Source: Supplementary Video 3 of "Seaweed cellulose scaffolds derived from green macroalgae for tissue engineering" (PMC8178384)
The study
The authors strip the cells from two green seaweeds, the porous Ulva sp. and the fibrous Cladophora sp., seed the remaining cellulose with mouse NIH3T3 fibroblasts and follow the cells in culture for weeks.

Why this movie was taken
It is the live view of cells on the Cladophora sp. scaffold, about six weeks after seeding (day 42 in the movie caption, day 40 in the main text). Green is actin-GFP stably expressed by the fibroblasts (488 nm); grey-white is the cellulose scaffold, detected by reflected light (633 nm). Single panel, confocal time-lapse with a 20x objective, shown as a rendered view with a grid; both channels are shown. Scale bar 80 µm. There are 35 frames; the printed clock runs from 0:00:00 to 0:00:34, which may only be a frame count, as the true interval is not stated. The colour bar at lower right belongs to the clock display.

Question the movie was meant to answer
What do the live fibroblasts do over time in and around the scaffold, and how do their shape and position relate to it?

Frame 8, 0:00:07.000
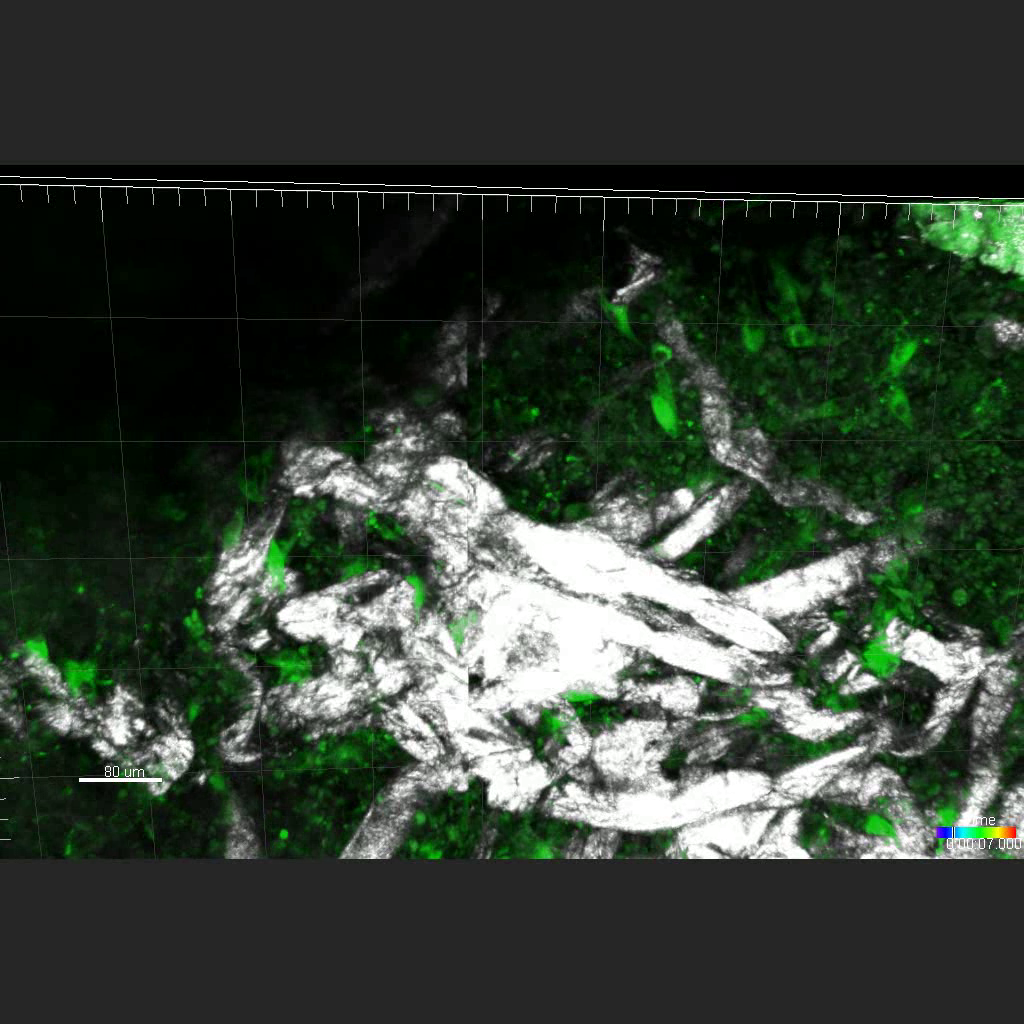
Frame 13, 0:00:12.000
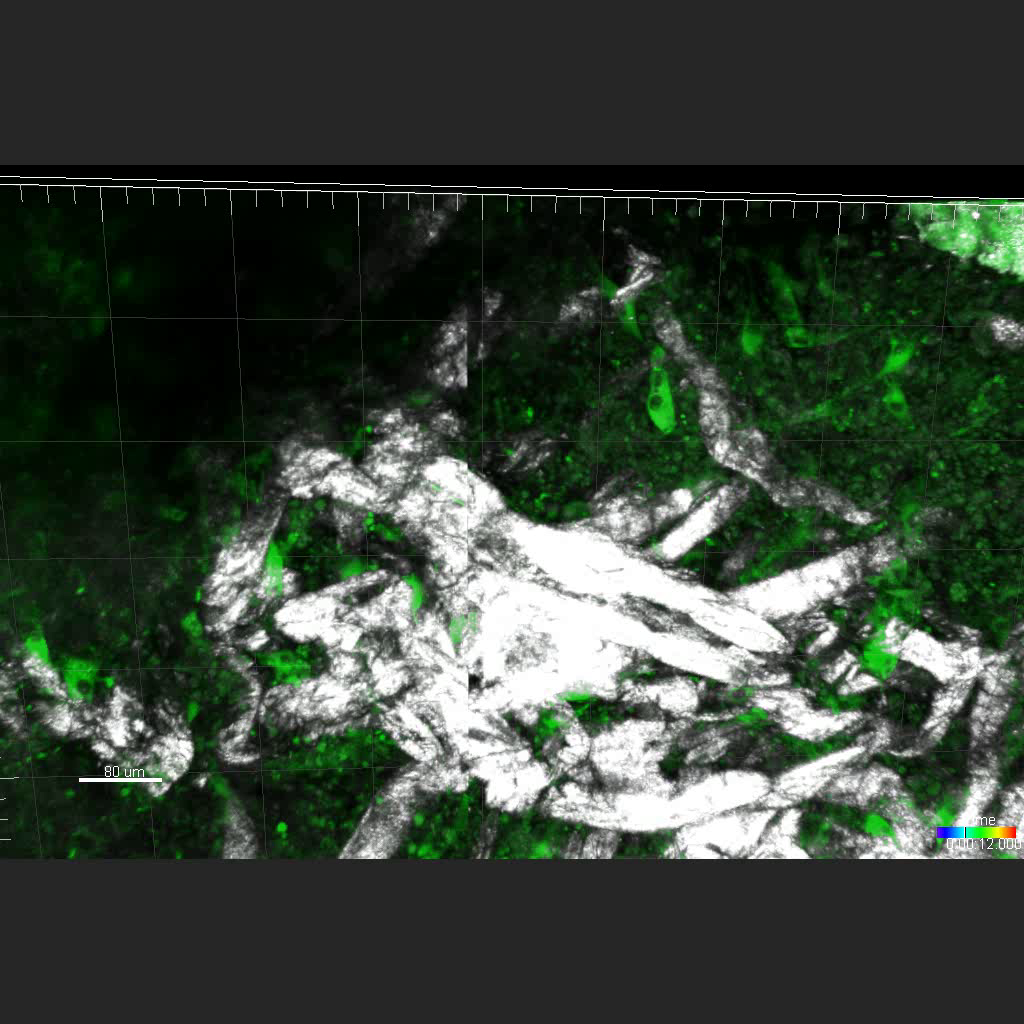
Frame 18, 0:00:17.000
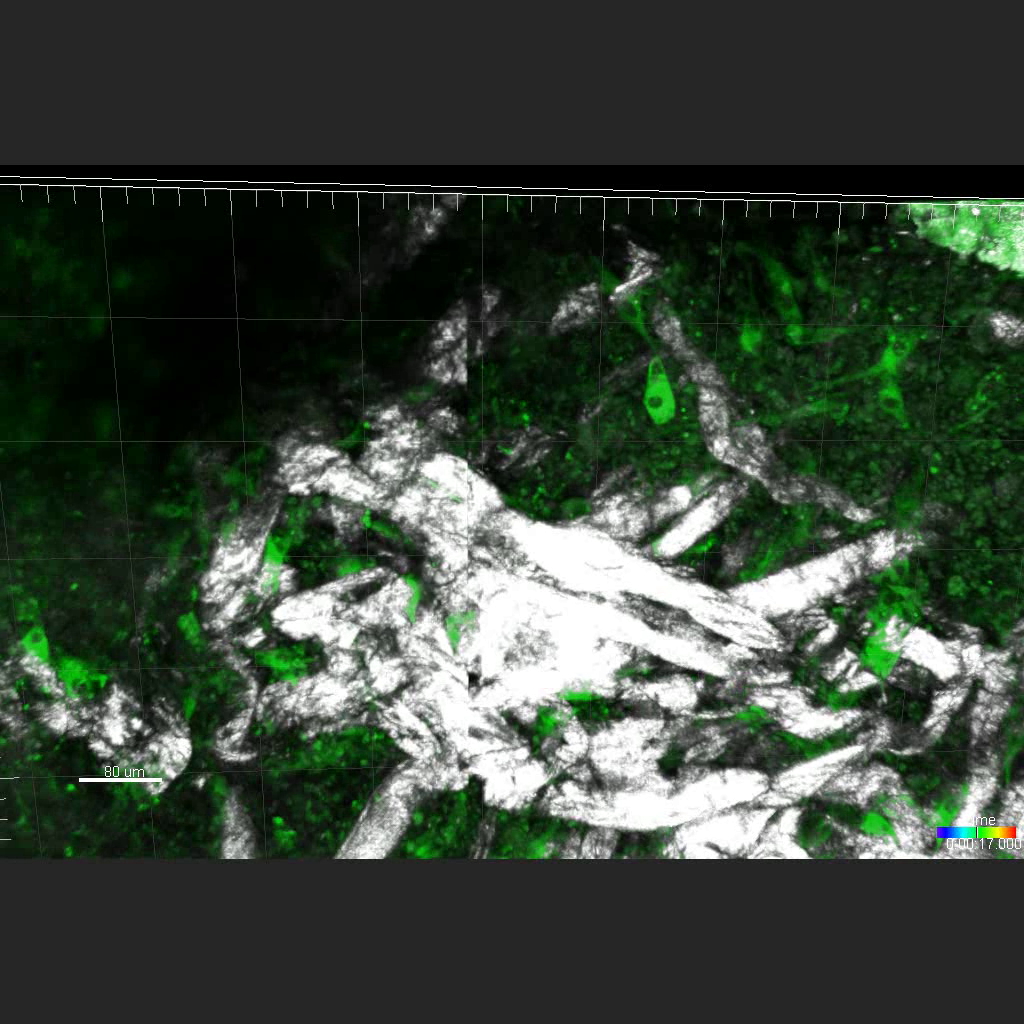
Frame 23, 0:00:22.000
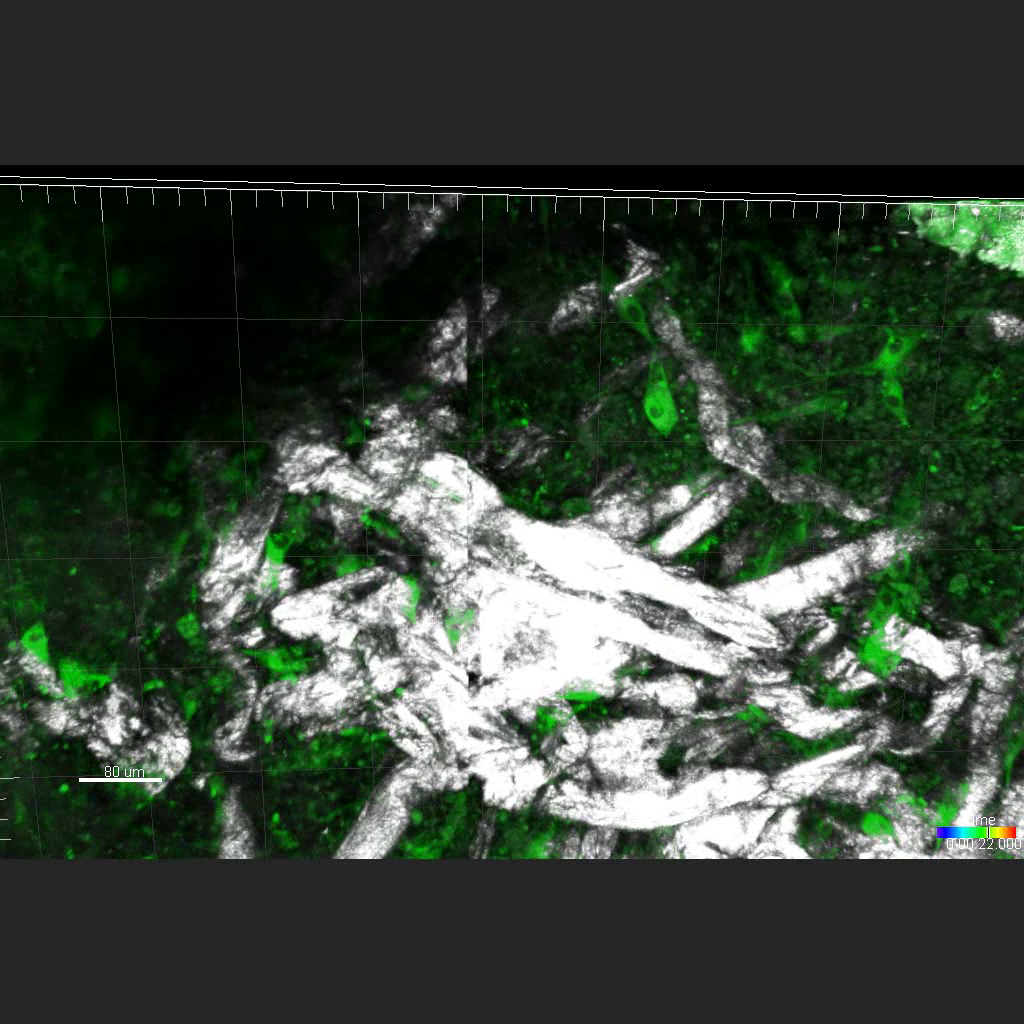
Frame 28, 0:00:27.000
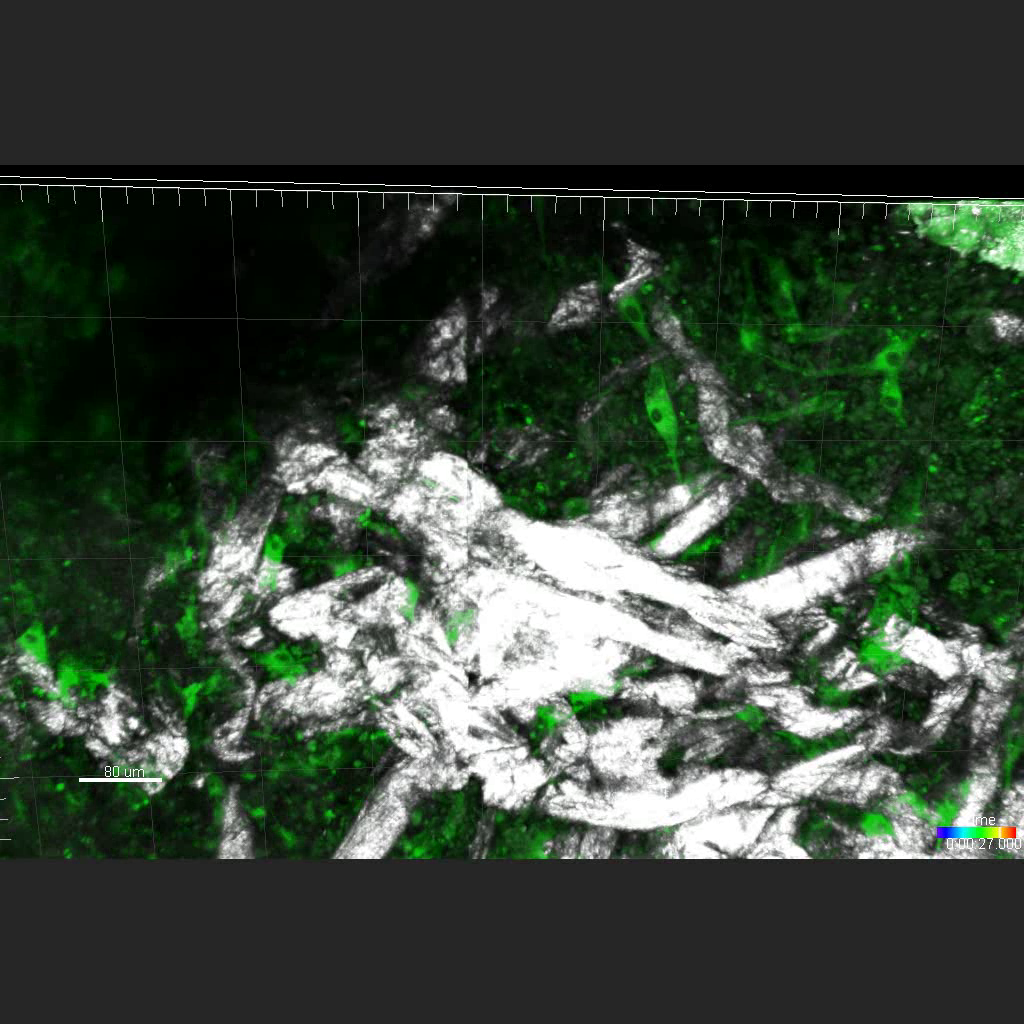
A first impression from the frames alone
A fibroblast away from the mat builds a long forked process that becomes continuous with another cell. Seen: the cell is a compact body at frame 8 and has a long thin process by 13. The process forks around 18-23, and by 28 an actin strand runs to a compact cell across the gap and persists to 35. Much of this happens while cellulose reflection changes little. Inference: process growth ends in a lasting cell contact, perhaps a route to a cell network spanning spaces with no filament. It could instead be two processes meeting or a nanotube-like link. Actin alone does not show whether the membranes join.

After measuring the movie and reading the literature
Fibroblast's forked arm reaches a neighbouring cell
On a seaweed cellulose scaffold, one mouse fibroblast puts out a long arm that swings upward and forks; in projection one fork grows until it meets a second cell about 120 µm away and stays to the end of the movie, while the other fork fades.

This is one event in one recording, with no usable depth, no membrane label and no known frame interval. Whether the two cells truly touch, join or exchange anything cannot be tested here.

Within those limits, the first reader described it correctly. The upper cell of a touching pair is compact at frame 8. By frame 13 a thin process runs from it to the end of an unrelated elongated cell. It leaves that spot, swings toward horizontal and forks at frames 18-20. The upper fork lengthens and meets a compact cell by frame 28, remaining to frame 35; the lower fork is hardly visible by 32-35.

Growth comes from the upper cell. Signal measured from the fork covers 0.11 of the gap at frame 18 and 0.67 at frame 24, while from the target's side it stays at 0.12-0.19. Branch contrast rises from 2-7 to 25-33, with two control lines at or below 8. Continuity is complete in 8 of 8 frames 28-35 at the working threshold. Against this, it is complete in only 3 of 8 at a stricter one and 5 of 8 in the merged movie, and single frames (21, 26, 27) fall back. Only 3 of 1200 random paths away from bright cells were continuous.

Drift is a pixel or so after frame 17, and the parent cell stays in place. General green rises and the image steps slightly at frames 11-17, so the trunk's first appearance could be partly a depth change; background sharpness shows no step there. The branch grows later, in a steady field.

In the independent Ulva movie, a forked process meets another cell by eye, but that cell then moves past it. So meeting recurs in 1 of 1 independent movie and a lasting link in 0 of 1. This weakens any rule that contact preserves a fork.

The paper states generally that slender protrusions connect neighbours, shows branched bridging processes in Figure 5D, and displays this very strand in Figure 5F with its arrow on the cell below. It does not describe the sequence. The nearest outside result is free-swinging fibroblast extensions that catch fibres and add secondary ones; cell-to-cell growth is also a recognised route for nanotubes, which this thick, forked process need not be.

The event is real, ordinary protrusive behaviour. What remains new is one recorded order of steps, with its cause untested.

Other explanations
1. Two processes meet in the gap. FOR: short pointed edge on the compact cell at about frames 24-28; at frame 26 the target side reads 0.32. AGAINST: target side flat at 0.12-0.19 over frames 16-24 while the fork side advances. About 0.1 as main route; a short late contribution from the target remains possible.

2. A pre-existing strand comes into focus. FOR: green rises in frames 11-17, the nucleus of the upper cell appears at about 16-17, image step at 16-17. AGAINST: background sharpness and mean nearly constant; the branch lengthens after frame 19 in a steady field and the process changes angle. About 0.07 for the trunk, 0.03 for the branch.

3. Strand passes above or below the compact cell. AGAINST: it ends there for 8 frames. Not excluded without depth; about 0.2.

4. Nanotube with open cytoplasm. FOR: thin, actin-rich, joins two bodies. AGAINST: thick tapered trunk, forked; no membrane or cargo marker. Below 0.05, untestable.

5. Retraction fibre. AGAINST: no strand at first and no separation of the bodies. Below 0.03.

6. Noise or compression. FOR: 3 of 1200 random paths fully continuous. AGAINST: ordered growth over many frames in both renderings. Below 0.02.

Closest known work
Nearest opened: PMC7374753 (passages): fibroblast side protrusions called twines swing freely in 3D until they attach to a neighbouring fibre, then secondary twines form. Same: swinging and secondary extensions. Differs: target is a fibre, and secondary twines follow attachment.
PMC8178384 (source, opened): same recording; general statement and end state in Fig. 5F, not the sequence.
PMC13237313 (review, passages): a protrusion grows from one cell to a target and then fuses. Same growth-then-contact order; fusion not shown here.
PMC10711657 (passages): nanotubes by outward actin extension. Same reach; different structure, no fork.
PMC10259485 (passages): nanotubes linked to mRNA transfer into mouse embryonic fibroblasts; transfer not tested here.
PMC6342997 (passages): networks of fibroblast protrusions in collagen; different question.
PMC11677820 (searched within): later macroalgal scaffolds; no match for these terms.
PMC2764386 (abstract only): dynamic fibroblast protrusions in collagen.

Left as new: one recorded instance of the order release, swing, fork, one fork kept at a cell on a cellulose scaffold.

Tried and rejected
Unconstrained automatic tip tracking failed by running into neighbouring cells in nearly every frame, including those with no strand; replaced by a gap scan from eye-read fork positions. One control line in a check overlapped a cell and was dropped. The first random-path test included real cells (about 1% continuous), so it was repeated away from bright cells (3 of 1200). Automatic scale-bar detection failed. The frame 13 process and the final strand differ in angle, and at frame 13 its tip overlaps another cell. 'No filament' in the gap means only no reflecting cellulose; fine fibrils or secreted matrix would not be seen. The wider idea of a cell network independent of the fibres is dropped: one link was counted.

